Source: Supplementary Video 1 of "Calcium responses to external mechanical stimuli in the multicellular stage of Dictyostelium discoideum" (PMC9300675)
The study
The authors image cytosolic calcium with genetically encoded sensors in the social amoeba Dictyostelium. When starved, single cells gather through streams into mounds, which go on to form migrating slugs. The authors ask how calcium behaves across these stages and which channels are involved.

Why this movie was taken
It is part of the basic description of calcium during aggregation, before any perturbation. It shows starved cells in aggregating streams, presumably wild type (no mutant is mentioned). The cells express YC-Nano15, a high-affinity FRET calcium sensor. Single panel, confocal; pseudocolour shows the ratio of the sensor's two channels, not cell brightness. The movie legend writes CFP/YFP, but the methods use YFP/CFP, which rises with calcium. No colour key is shown; dark blue is presumably low ratio, and green to yellow higher. Frames are 10 s apart; the printed clock runs from 00:00 to 30:00 (min:s). Scale bar 50 µm.

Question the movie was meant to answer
How does cytosolic calcium vary over time and across the cell population in aggregating streams?

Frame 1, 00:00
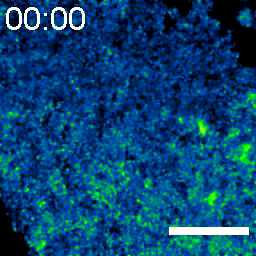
Starved Dictyostelium amoebae are gathering here into a multicellular stream, a crowd more than 100 µm wide with ragged margins where it meets bare substrate and one small group of cells lying apart. In other work, such cells coordinate by cAMP relay: a cell senses extracellular cAMP through surface receptors such as cAR1, moves up the gradient and secretes more cAMP, so pulses pass from cell to cell every few minutes. The same stimulus raises cytosolic calcium, through entry across the plasma membrane and probably release from stores, with the channel-like protein IplA required; pumps then restore the low resting level. YC-Nano15 binds calcium at nanomolar concentrations, so it can report small departures from rest. The movie asks whether calcium rises in single cells independently or in waves shared by the population.

At this moment most cells are near rest, particularly across one half of the stream. The other half has a patchy, modestly higher ratio, and a few spots about the size of one cell or smaller stand out strongly, including one with the highest ratio in the field. Calcium is therefore uneven between neighbours. The broad patch could be a wave passing or fading, or a lasting difference in baseline or sensor signal; a single frame cannot separate these.

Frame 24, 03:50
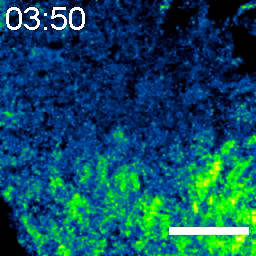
The amoebae are raising calcium in relay: a wave crosses the crowd, dies away, and a second follows. The first rise enters at the edge of the patchy side by 00:30, strongest toward the open-margin flank, and crosses as a broad, oblique, ragged band at about 80-100 µm/min. It reaches the far corner last, at about 02:30-02:50. The patch at 00:00 was probably not this wave arriving: it hardly changed for 20 s until the band came through, and the same cells afterwards settled lower than they began. It was more likely the slow tail of an earlier response.

Cells at any one place recover in about 50 s. A second wave enters at the same edge from about 02:50, while far-corner cells are still high from the first, and by 03:50 it fills the entry side, roughly 3 min after the first peaked there.

Amoebae typically crawl around 10 µm/min, so the signal is passing between cells, not being carried by them. The speed and interval fit cAMP relay, with each pulse opening calcium entry and adaptation keeping just-fired cells briefly unresponsive, though cAMP is not imaged here. Both waves came from the same side, so the source probably lies beyond it. Low cells within the band suggest that neighbours respond unequally.

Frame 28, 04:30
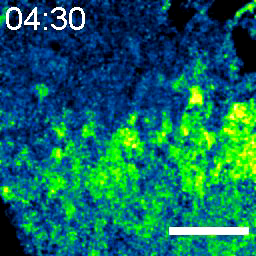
The second calcium wave is advancing through the stream by recruiting new cells at its front while cells behind it recover. The leading edge has moved roughly 30-50 µm in 40 s, fastest along the open-margin flank. Through this half of the stream it is slower than the first wave but still several times faster than amoebae usually crawl. By 04:30 many cells nearest the side it came from have dropped toward rest, so the high zone is a travelling band, which fits cells clearing calcium after a transient response.

The front is ragged because cells do not fire together. One roughly cell-sized spot ahead of the main band appeared by 04:10 and strengthened almost in place over the next 20 s, while its neighbours stayed low; another lone cell rose well ahead by 04:30. Probably cAMP diffusing ahead reaches threshold first in the more sensitive cells, although spontaneous firing is possible. The outlying cells at the margin also rose, before the band reached them, so they may be responding separately.

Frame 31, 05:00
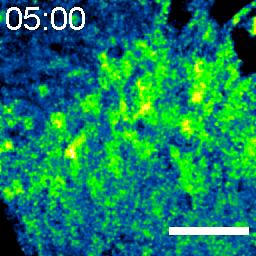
The second calcium wave speeds up through the middle of the stream, where cells relay the rise over roughly 50 µm in 30 s. On the open-margin flank the front already nears the stream's edge, while on the opposite side it advances only about 30 µm, leaving the front oblique and the far corner cells near rest. The slower pace noted earlier was therefore not a fixed property of this wave. Local differences in cell packing, cAMP breakdown or recovery from the first wave could explain the uneven speed, but none is measured here.

Cells are recruited in patches: a small cluster fired ahead of the front by 04:40, and the cells between joined over the next 20 s. The lone cell that rose early on the slower side stays modestly raised while its immediate neighbours remain low, so one active cell is evidently not enough to start a local wave here.

Behind the front, many cells have fallen toward rest, yet some groups stay high for at least 30 s, so response duration also varies between cells.

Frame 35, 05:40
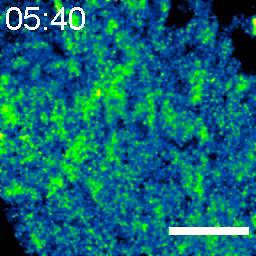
The second calcium wave is still crossing the last corner of the stream while recovery spreads behind it. Along the open-margin flank and the middle it has already reached the far margin, so little is left to recruit there. On the opposite side the front gains roughly 30-40 µm in 40 s, and in the far corner only scattered cells have begun to rise by 05:40. The highest ratios have largely gone, while cells on the side where the wave entered settle into a low, mottled state, presumably as pumps clear calcium and the cAMP stimulus wanes.

The far-corner cells are thus being reached late. Whether they will respond fully cannot be judged yet: they were the last to lose calcium after the first wave, so lingering adaptation is possible.

Recovery remains uneven. Strong responders on the side opposite the open margin stay high until about 05:20 before dropping, and one column of cells near the open margin is still raised at 05:40. In the small outlying group, one part has fallen while another stays high, so its members are not recovering together.

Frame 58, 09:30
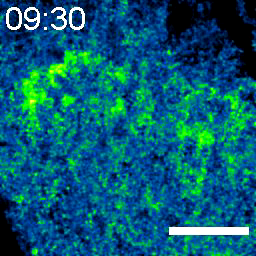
The amoebae finish the second calcium wave, return almost to rest, and then fire a third. Cells in the far corner respond strongly, peaking at about 06:10-06:20, before falling over the next minute. They were reached late, so there is no need to suppose that they were refractory or insensitive.

The stream then stays mostly low for more than a minute, with faint mottling on the entry side that neither grows nor spreads. One cell in the middle rises at 07:40 without recruiting its neighbours, again suggesting that a wave needs a larger group or a shared stimulus.

From about 07:45 a band enters from the same side, nearly 5 min after the second wave began there. It is smoother than the second wave: its front covers about 40 µm per 40 s at first and faster beyond the middle, leading toward the far corner by 09:30. Each region stays high for only about 45 s, against 65-85 s in the second wave, so these cells fire in closer step or clear calcium sooner. A longer rest may have let them recover more evenly, though the response is no stronger for it in most places. A periodic source beyond the field, probably of cAMP pulses, remains likely.

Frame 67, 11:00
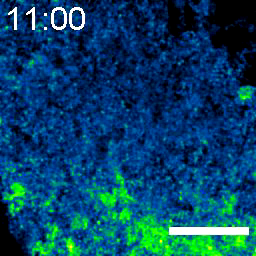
The third calcium wave ends in the far corner while a fourth is already starting on the entry side, so cells in different parts of the stream are at opposite phases of the same cycle. Far-corner cells peak between about 09:30 and 10:00, and most fall by 10:20; a small group holds a weak rise until about 10:40. A roughly cell-sized spot stays low among them throughout, either an unresponsive cell or a gap.

The new wave starts patchily. Cell-sized foci appear near the entry edge from 10:00, clusters form by 10:40, and by 11:00 these merge into a ragged band whose tips reach about 40-50 µm inward. Behind the third wave, entry-side cells are evidently excitable again, presumably recovered from adaptation.

This onset comes only about 2.5 min after the third, against nearly 5 min before it, so the source I called periodic is at best irregular. A small group at the flank margin, high with the third wave at about 09:50, dims until about 10:40 and rises again by 11:00, well ahead of the band. Its calcium never quite returned to rest, so it probably clears slowly or is unusually sensitive.

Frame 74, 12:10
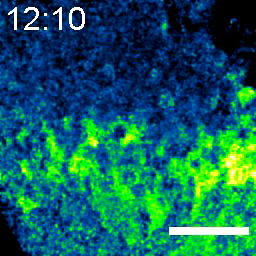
The fourth wave is advancing through the stream while the far half stays near rest. Its front gains about 60 µm in 70 s, somewhat slower than the third wave over the same ground. It followed its predecessor after an unusually short interval, so the cells ahead may be only partly recovered from adaptation. Yet across the middle and the open-margin flank these cells rise higher than they did in the third wave and stay high for longer, which argues against simple incomplete recovery. Packing, or a slower and longer cAMP stimulus, could also explain the pace.

Recruitment is uneven: the cells fire in clusters and short strings running along the direction of travel, possibly files of aligned cells. A group near one flank reaches the interval's highest ratio by 12:00-12:10. Recovery is most advanced in the entry-side corner away from that group.

The flank-margin group already raised at 11:00 stays high and strengthens, yet its neighbours rise clearly only as the band nears. Another cell-sized spot on the far margin stays raised from 11:40. Both probably reflect local responses, and sustained calcium in one small group again fails to start a wave.

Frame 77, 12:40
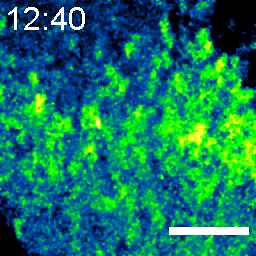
The fourth wave breaks into a sudden spurt along one flank, where cells fire across roughly 45-55 µm in 30 s. The middle gains about 30-50 µm and the opposite side about 25 µm, largely through scattered, cell-sized early responders with low cells between them. Slow recovery from the third wave therefore cannot hold back the whole front equally.

The flank fills in two steps. A few cells ahead of the band, some already faintly raised at 12:10, strengthen by 12:20, and others along the open margin follow by 12:30. By 12:40 most cells between them have joined, too abruptly for simple one-by-one relay. Probably cAMP built up across the zone, the most sensitive cells responded first, and their own release helped push the rest over threshold. The raised margin cells I called local responses may thus have been early responders to this wave.

Behind the front, the flank group that peaked around 12:10-12:20 is declining by 12:40, while entry-side cells keep falling patchily toward rest.

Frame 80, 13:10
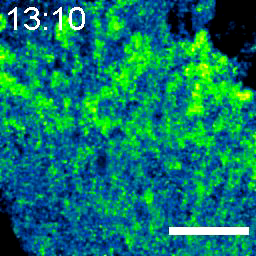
The middle of the stream now catches up with the flank, so the fourth wave regains a broader, though still patchy, front. A lone early responder seen ahead at 12:40 becomes part of a firing cluster by 12:50, and its neighbours link it to the main band by 13:00. By 13:10 scattered groups toward the far corner have risen, 40-50 µm beyond the middle's earlier main front; the side opposite the flank gains roughly half that. Spread from early foci fits cells near threshold being pushed over by shared cAMP, which probably also explains the sudden spurt.

The flank cells that fired almost together do not recover together. Most peak around 12:50-13:00, then many fall by 13:10, leaving a short column and one margin cell high. The strongest group behind them holds until 12:50 and has largely cleared its calcium 20 s later. Recovery thus follows the front closely, keeping the wave a travelling band, while clearance or continued stimulation probably differs between cells.

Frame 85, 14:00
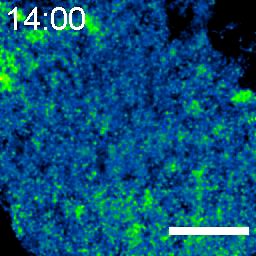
Clearance now overtakes recruitment, and the fourth wave collapses through the middle and flank. Most of these cells drop from high calcium to near rest between 13:10 and 13:40, the inner half of the stream fading within about 10-20 s although it had been recruited over 30 s. Cells that fired nearly together are probably recovering together, as pumps remove calcium and phosphodiesterase clears cAMP. The short column on the flank shrinks to two cell-sized spots, which persist past 13:50 and are faint by 14:00. The margin group stays high throughout; if it is the one raised since 11:00, calling it an early responder is too simple, and it probably has slow clearance or sustained entry.

In the far corner the wave is still alive. Cells there rise patchily but substantially by 13:20, a few very strongly, and as a group hold for about 30 s before a slow decline that is unfinished at 14:00.

The entry side keeps a mottled, slightly raised level without building up, and a few cells and small groups stay bright there. These are more likely slow recoverers than the start of another wave.

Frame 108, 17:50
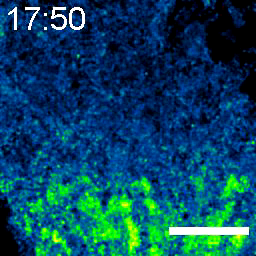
The amoebae complete a fifth calcium wave, return almost to rest and begin a sixth. The entry edge starts to rise at about 14:10; by 14:40 a dense band fills that edge, and it covers about 50-60 µm in the next 40 s, roughly 1.5-2 times the fourth wave's early pace. By 16:00 only the far corner and scattered flank cells remain high, and by 16:30 most have recovered. The fifth wave came nearly 4 min after the fourth, so the cells may have recovered more evenly from adaptation and relayed faster. Their responses are nevertheless brief, about 40 s, and weaker through the middle and flank than in the fourth wave, so they were not simply more excitable.

The sixth wave starts in patches by about 17:00, and by 17:50 clusters and strings reach about 50 µm inward. It follows after less than 3 min and gains about 20-40 µm between 17:10 and 17:50, so it again combines a short interval with a slow, patchy start.

The flank-margin group dims before the fifth wave, brightens with it at about 15:50, and is near rest by 17:50. My suggested clearance defect thus cannot be permanent; prolonged calcium entry, renewed by each wave, is more likely.

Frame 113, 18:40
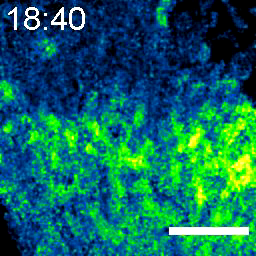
The sixth wave now propagates more strongly: its front crosses about 40-65 µm in 50 s, somewhat faster than the 20-40 µm of the previous 40 s and quickest along the flank. The acceleration as patches fill in suggests that patchy nucleation, at least as much as lingering adaptation, made the start slow.

The flank cells lead, with clusters joining between 18:00 and 18:10, and a few margin cells rise just ahead before the band takes them in. The opposite side largely catches up by 18:30, leaving a lagging notch between them. The flank also responds most strongly, and its highest cell-sized focus, at 18:20, fades by 18:30 while others nearby rise. Stronger local cAMP or greater sensitivity could explain this.

Many entry-side cells are meanwhile declining, fastest in the corner away from the flank. Well ahead, one interior focus and one at the margin of the bare substrate appear by 18:30, with neighbours still low; these could be early responders or independent firing.

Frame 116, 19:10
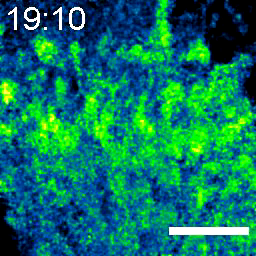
The sixth wave is advancing on two fronts: the main band moves forward while cells ahead of it recruit their own neighbours. The band gains about 20-25 µm in 30 s, reaching the flank's open margin by 19:00. The two foci seen at 18:40 now look like early responders, not isolated firing. The interior one strengthens and enlarges, and the one at the bare-substrate margin lengthens into a string of active cells by 18:50, growing back toward the oncoming band. By 19:10 its near end spreads sideways into the stream, with quieter cells still between it and the band.

Recruitment against the wave's direction suggests that these cells relay cAMP locally into neighbours already near threshold, although graded sensitivity could produce the same order. Unlike earlier lone cells, then, this margin focus is followed by local spread.

Behind, the strongest flank group loses most of its high calcium by 19:00-19:10, and entry-side cells continue recovering. The outlying cells mostly stay low.

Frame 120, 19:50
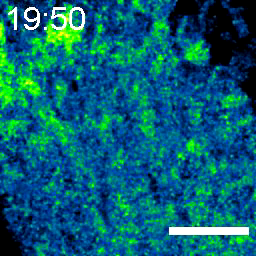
The sixth wave is now collapsing across the middle and flank while it still recruits cells toward the far corner. Much of the main band falls toward rest between 19:20 and 19:40 as calcium removal outpaces entry. The loss is broad but ordered: entry-side cells had dropped by about 19:00, the middle drops at about 19:25-19:35, and cells beyond it follow. Recovery thus sweeps in the wave's own direction, somewhat faster than the front did, so cells recruited later stay high for less time. A falling shared cAMP stimulus, as phosphodiesterase degrades it, could shorten the later responses.

In the far corner, the interior focus peaks around 19:20 and then weakens, but cells just beyond it fire strongly by 19:30. Others between it and the far side's edge rise by 19:40, again suggesting that early responders help relay the wave.

The string at the bare-substrate margin fades without forming a lasting second front, so its backward spread was brief and local. One group at that margin stays raised throughout, outlasting its neighbours.

Entry-side cells stay faintly mottled at 19:50 while their overall calcium is still drifting down, which fits slow, uneven recovery.

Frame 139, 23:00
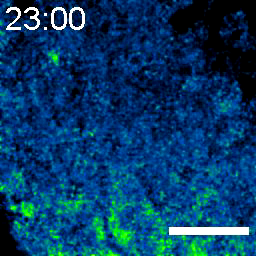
The amoebae complete the sixth wave, run a seventh and begin an eighth. Far-corner cells return nearly to rest by 20:50. The entry edge stays low until about 20:00 and then rises abruptly as the seventh wave enters. It forms a dense band by 20:50 and advances about 45-50 µm in the next 30 s, strongest toward the flank, yet each region stays high for only about 45 s and the rise through the middle is several times weaker than in the sixth wave.

By 22:00 that band has collapsed. In the far corner only a few clusters fire, briefly, at about 21:40-21:50. These cells were still high from the sixth wave at 19:50-20:20, so incomplete recovery from adaptation could have limited their response; a weaker cAMP pulse is also possible.

Two margin groups in the entry-side corner away from the flank are high by 22:30. By 23:00 clusters and strings rise along the entry side, a little under 3 min after the seventh wave's onset. In the far corner, a spot within one of the earlier clusters, raised at 22:00 and faint at 22:30, strengthens again without recruiting neighbours, possibly one cell firing twice.

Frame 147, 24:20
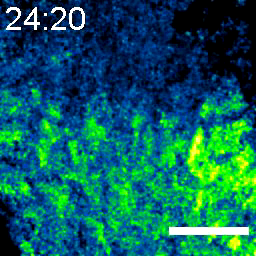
The eighth wave gathers strength as it advances through the stream. Its cell-sized early responders move the leading edge inward by about 30-45 µm between 23:00 and 23:40, with many low cells left behind it, and by a similar 40-45 µm over the next 40 s, including the side opposite the flank. What changes is mainly how fully the front fills: scattered foci give way to dense groups. This again fits patchy nucleation followed by cooperative relay, with cAMP probably building until many cells cross threshold.

The flank shows this most clearly: elongated, cell-sized foci fire by 23:30, the cells between them join by 24:10, and the highest ratios develop there. One roughly 13-µm focus stays raised almost in place for 50 s while the front passes beyond it, so the signal travels on without that cell.

Entry-side cells recover only partly by 24:20, leaving a broad active zone. A group at the open flank margin rises by 23:30, yet cells between it and the band respond only as the front arrives. The far-corner spot fades by 23:10 and returns faintly by 24:00-24:10, still without recruiting its neighbours.

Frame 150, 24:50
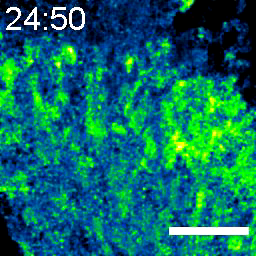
The eighth wave now sweeps through the whole width of the stream, recruiting cells over about 40 µm in 30 s. The flank keeps pace and reaches its open margin by about 24:40; its cells also fill in to form the densest active zone and lose some of their earlier peaks. The front elsewhere is looser, made of files and foci with low cells between, so the sides differ more in how completely cells join than in speed.

The repeatedly active far-corner spot strengthens by 24:30, and several nearby cells join by 24:40, before the main band links up with them. It probably marks sensitive cells whose neighbours respond only once the incoming cAMP brings them near threshold; local relay from the spot is possible but unproven. Similar foci in the middle appear by 24:40 and strengthen.

Entry-side cells now fall more completely toward rest, narrowing the active zone, although one elongated cell-sized spot behind the flank stays raised. At 24:50 a strong response also appears at the bare-substrate margin, well ahead of the front.

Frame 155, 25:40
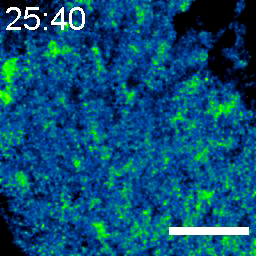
Calcium removal now overtakes recruitment, and the eighth wave collapses through the flank and middle while still reaching the far end of the stream. The dense flank zone loses its peaks by 25:10 and most of its raised calcium by 25:40. Recovery follows the direction of the wave but sweeps across the stream roughly 1.5 times as fast as the front did, so it does not simply retrace it; a falling shared stimulus plus pumping could end late responses early. A patch at the open flank margin outlasts its neighbours.

Ahead, elongated foci rise in the previously quiet far region between 25:10 and 25:20, roughly 25-30 µm beyond the earlier front, but the cells between stay low. Weaker cAMP or partial adaptation could explain this sparse response. The early responders at the bare-substrate margin persist to 25:30 without starting a lasting second front.

A group on the edge opposite the flank stays high throughout, so prolonged responses are not confined to the flank. Small entry-side foci, one present since 25:20, could be a ninth wave nucleating or slow recovery.

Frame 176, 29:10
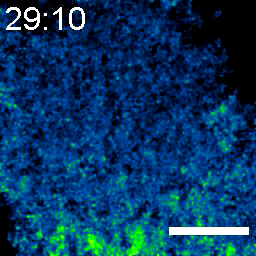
The amoebae complete a ninth wave, fall almost to rest, and begin a tenth. A few entry-side foci persist to 26:20, but calcium along that edge keeps drifting down until about 26:00 and only then rises, so those foci were more likely slow recoverers than early nucleation. A dense band follows by 26:50, and its front covers about 40-55 µm in 30 s, fastest and strongest along the flank. Each region stays high for only about 50 s, and the rise through the middle is well below that of the eighth wave. By 28:00 the middle has cleared its calcium, leaving modest patches in the far corner and a few high margin cells.

The patch at the open flank margin declines by about 26:00, rises again with this wave, and outlasts most neighbours to 28:00. Its prolonged calcium is therefore renewed by each of these waves, perhaps through greater sensitivity or longer entry.

New foci at 28:40 become clusters along the entry edge by 29:10, about 2.5 min after the ninth wave's onset. They are now strongest away from the flank, so the flank does not always lead.

The outlying cells have vanished from the bare gap as the stream margin extends there; they probably crawled in, though they may have left the focal plane.

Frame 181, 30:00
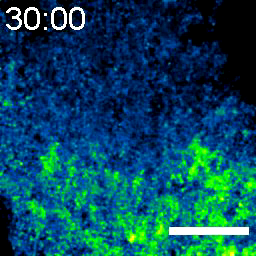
The tenth calcium wave shifts from patchy nucleation to cooperative relay, and the flank takes over although it did not lead the onset. Until about 29:30 cells mainly fill in on the entry side, with a few cell-sized foci ahead. By 30:00 the ragged front is about 35-60 µm further in, most along the flank. Flank cells join most abruptly, with strong calcium spreading roughly 15-20 µm in the last 10 s, as if shared cAMP had carried many over threshold together. Away from the flank, an early focus peaks around 29:40 and then weakens while neighbours fire, so brief responders can also precede the front.

The patch at the open flank margin drops by 29:30 and has not clearly risen again, so its prolonged calcium does end between waves.

Cells ahead remain near rest as the movie ends. Ten waves began in 30 min, about 3 min apart on average, and they alternated. The second, fourth, sixth and eighth, like this one, followed a short interval and began in patches, and those four became broad, strong responses; the others were sharper, briefer and mostly weaker. Calcium pulses thus travel through the population, with differences in timing, strength and recovery both between cells and between successive waves.

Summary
Starved amoebae in this stream share calcium as repeated travelling pulses. Cells at one edge fire first, their neighbours follow, and cells behind return toward rest. The first wave entered just after 00:00, and nine more began at that edge near 02:50, 07:45, 10:20, 14:10, 17:00, 20:05, 22:50, 26:15 and 28:40. Intervals there alternated between about 2.5 min and 3-5 min. Waves alternated too: the second, fourth, sixth and eighth, after short intervals, began as scattered foci, started slowly (about 40-65 µm/min), then accelerated into broad, strong responses lasting about 60-85 s. The first, third, fifth, seventh and ninth were smoother, usually faster at entry, and lasted only about 40-55 s. All travelled far faster than amoebae crawl, so the signal passes between cells. The cells' fine pattern meanwhile drifted about 2-3 µm/min toward the entry side, as expected if they move toward the source. In other work, cAMP waves travel outward through streams while cells move inward, with a period falling to 2-3 min late in aggregation (PMC6478855), and cAMP-evoked calcium needs extracellular calcium and IplA (PMC13696953). The rhythm here fits that, but cAMP was not imaged. Calcium waves could accompany relay without being needed for it: in the study's companion movie, cells lacking IplA still form streams, and I saw no clear calcium waves in the parts sampled.

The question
The movie answers this clearly in pattern but only partly in numbers. Cytosolic calcium rises and falls roughly every 3 min, in waves passing from one side of the stream to the other. At 09:30 the band has reached the far side while cells behind recover; at 14:00 most cells are low just before the next wave; 23:00 shows patchy onset and 30:00 a ragged advancing front. Neighbours differ in timing, strength and duration, some fire alone, and recovery sweeps across behind the front. The ratio gives no absolute concentration, cells are not reliably resolved or tracked, and one field cannot show the wave source or how typical this stream is.

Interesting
1. Broad, strong waves alternate with brief, mostly weaker ones through all nine completed waves; the alternation is clear, its cause is not. A large response may leave cells only partly recovered, so the next is small and lets them recover; or two sources may alternate. Imposing evenly spaced cAMP pulses on such cells, at 2.5 to 6 min, would separate these: alternation at short intervals only would favour incomplete recovery.

2. Isolated foci fire ahead of the front, often without spreading (07:40; far corner, 22:50-23:00). They may be sensitive cells, with a wave needing several active cells; moderately sure. Optically stimulating cAMP production in one cell versus several, with calcium imaging, would test this.

3. A small group at the flank margin fires with each wave from the third to the ninth, sometimes a minute early, and outlasts its neighbours; between 11:00 and 16:30 it dims but never reaches rest. Calcium entry may be prolonged there, but moving cells could have replaced one another; low confidence. Mixing in a few cells with a nuclear marker would allow tracking, and chelating external calcium during a plateau would test entry.

